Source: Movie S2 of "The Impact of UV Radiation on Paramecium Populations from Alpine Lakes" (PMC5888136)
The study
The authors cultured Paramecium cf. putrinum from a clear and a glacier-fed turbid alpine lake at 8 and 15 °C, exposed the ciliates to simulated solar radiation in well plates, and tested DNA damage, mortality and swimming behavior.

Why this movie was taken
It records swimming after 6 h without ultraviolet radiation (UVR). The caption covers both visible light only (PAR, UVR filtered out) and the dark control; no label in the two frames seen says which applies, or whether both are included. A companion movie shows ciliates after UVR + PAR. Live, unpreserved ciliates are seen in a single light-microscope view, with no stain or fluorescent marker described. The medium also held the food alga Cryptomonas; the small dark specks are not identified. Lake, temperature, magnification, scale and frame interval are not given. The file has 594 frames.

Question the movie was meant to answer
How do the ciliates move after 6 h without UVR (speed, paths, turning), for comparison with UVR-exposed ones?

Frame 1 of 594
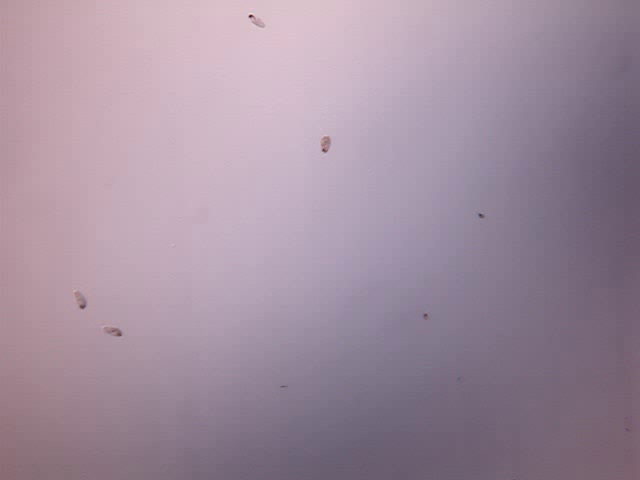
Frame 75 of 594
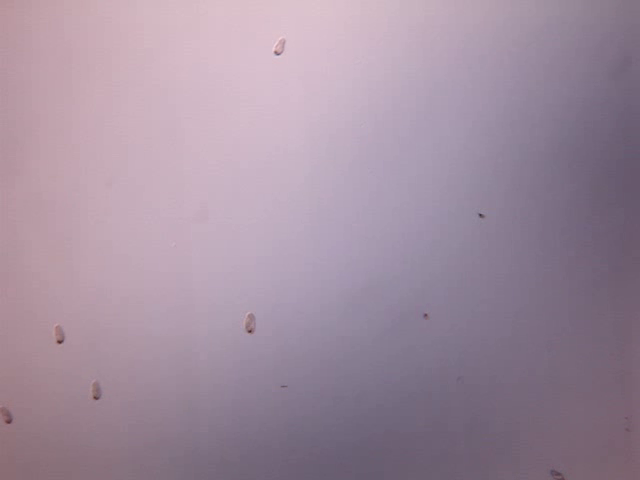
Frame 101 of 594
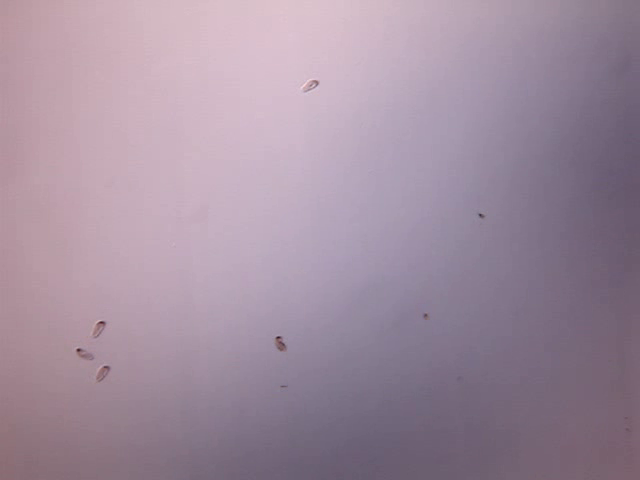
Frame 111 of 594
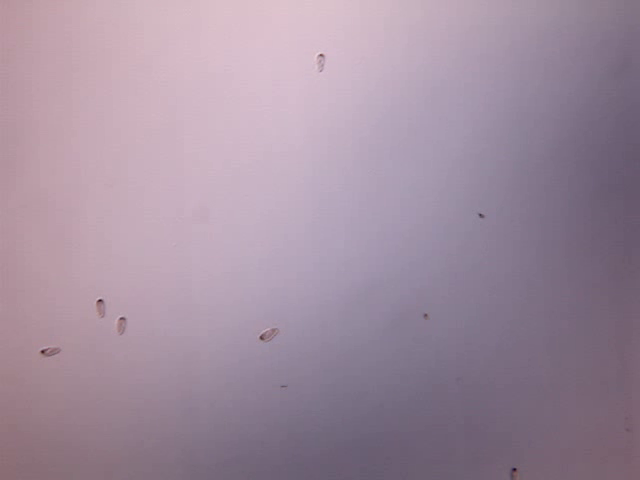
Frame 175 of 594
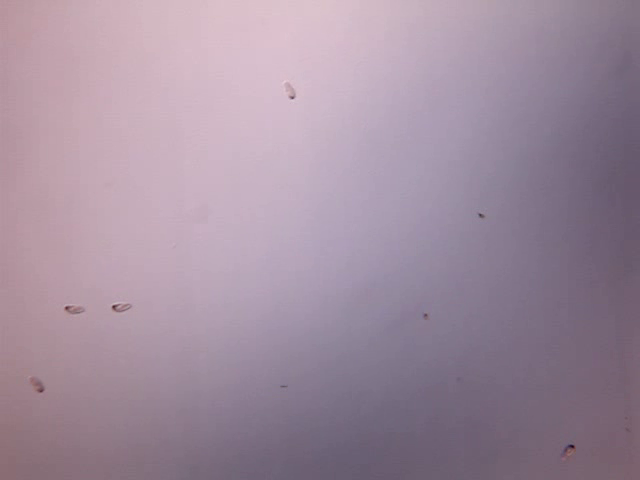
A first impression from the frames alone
Circling cells may keep one body face toward the surface instead of rolling, which would explain the shared counterclockwise sense. Appearance in the close-ups seems tied to heading, not to time or identity. Cells facing left show a clear outline with one curved dark line and a pale interior (322, 337, 491-525). Cells facing down-right look mottled (136, 187, 549), and cells facing up look smooth with a dense tip (119, 263, 469). A free-swimming, rolling Paramecium should show different faces at the same heading. If the same face is presented at each heading, these cells are gliding on one surface without rolling, and a fixed left-right asymmetry would give them all the same turning sense. The fast clockwise/weaving cell, which alternates between short/dark and long forms, would then be the off-surface helical swimmer. The notes saw non-rolling in only one cell and elsewhere read similar changes of look as rolling. Uneven oblique lighting probably creates the heading dependence, but it would repeat cleanly only if the cells are not rolling.

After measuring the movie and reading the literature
Circling Paramecium keep the same face toward us
In one control movie, eight tracks of Paramecium (at least four different cells) look the same each time they return to the same heading, so they move without rolling, and they nearly always curve counterclockwise, while two other tracks tumble or roll.

What cannot be tested comes first: this single top view has no side view or focus series, so contact with a surface is inferred, and the cause of the turning sense is open.

A freely swimming Paramecium rolls as it advances, so it should show different sides at the same heading. In this no-UV movie the circling cells do not. I rotated every image so the leading end pointed up and compared looks by heading. Three cells followed through many loops returned to nearly the same image at the same heading: correlations 0.97, 0.98 and 0.97 between visits at least 30 frames apart, against about 0.8 for headings far apart. A template from other cells predicted all eight glider tracks, at least four cells, at 0.95-0.98. The measure can fail: mirrored crops fall to 0.80, and so does the weaving cell; an early track scores 0.83. Two gliders deviate briefly on entering the view. Locked rolling is unlikely, since loop lengths vary threefold and straight runs of up to six body lengths keep the look.

Do the cells show the same face? Lighting very probably makes the headings differ, so I averaged each of the three long-tracked cells over all headings. A small asymmetry remained, of the same hand in 3 of 3 (correlation of the asymmetric parts 0.86-0.96). That fits one shared face, though handed optics or biased axis fitting are not fully excluded. The dark line should not be called the oral groove.

The second half of the idea, that the fixed face explains the shared sense, is weaker. All eight glider tracks turned net counterclockwise: 1,695 frames against 16 by body axis. The small edge cell, which does not fit the common template (0.68-0.76) but matches itself (0.95), did too. Against a causal link, the early non-matching cell made about two net counterclockwise turns, and one glider bent clockwise for 16 frames with the same face showing. In the UV movie, the one mobile cell turned clockwise on the spot with its face kept. Near-wall flow or beat direction is at least as good an explanation.

The source paper reports only slowing and abnormal swimming after UV; its one figure and supplement are silent. Sliding on glass, against helical swimming in bulk, is published for P. caudatum. What is left is a measured case in another species plus an unexplained one-sided circling in this field. Focusing on the top and bottom of the well would test whether the sense reverses.

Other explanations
1. Cells roll but look alike at every roll angle: ~3%. Against: two tracks in the same field change look at fixed heading, also in full-length views (track 1, 0.85), although some of that is pitching.
2. Roll locked one-to-one to each loop: ~2%. Against: loop lengths in track 0 are 72-240 px and straight runs keep the face.
3. Lighting: very probably makes the headings differ from one another (inference), but cannot make one heading repeat unless the face is fixed. Heading averaging leaves a same-handed asymmetry; optics that are themselves handed, or a shared bias in axis fitting, are not fully excluded (~20%).
4. Vortex or stage motion: unlikely; cells circle on separate centres and specks stay put in the frame sheets.
5. Counterclockwise sense from cilia beat direction or near-wall flow in any near-wall cell, whatever its face: about as likely as the fixed face (~45%); fits track 1.
6. Chance agreement: with only 4 proven separate common-template cells plus one edge cell, weak but not negligible for the sense (5 of 5 alike by a fair coin, two-sided, about 6%).

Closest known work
Nearest: PMC6284593 (opened): P. caudatum swims helically in bulk but slides on glass, slower, wall-side cilia stalled. Same: sliding mode versus helical mode. What is left as new: another species, direct measurement that the face is fixed across laps, and the one-sided circling. 
PMC8208649 (passages): rolls about once per second when swimming; can slide along surfaces; cilia beat right and rear. PMC4541324 (passages): circling Paramecium, rare, left unanalysed, no sense given. PMC9775370 (passages): circular paths after microplastics in P. bursaria. PMC3794946 (passages): Tetrahymena trapped at water-air interface; no preferred sense in passages. PMC9946239 (passages): model. Ohmura et al. 2018, the original sliding study, is cited in PMC6284593 but was not found, so its content is unchecked.

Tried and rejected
Automatic tracking of the weaving cell failed, replaced by guided waypoints. Very low same-heading pairs in tracks 2, 5, 10, 14 (0.48-0.62) were head/tail misassignments; corrected minima are 0.90-0.92. Five apparent clockwise frames of track 10 vanish with the body axis; frames 399-410 show two cells side by side. Earlier turning count from centroid velocity (1,494 v 20) is replaced by the body-axis count. A first body-axis script crashed and was rerun. Rejected: clockwise motion always means off-surface (track 12). Not testable: dark line as oral groove. Lateral inversion by the microscope is unknown, so absolute handedness is not claimed.

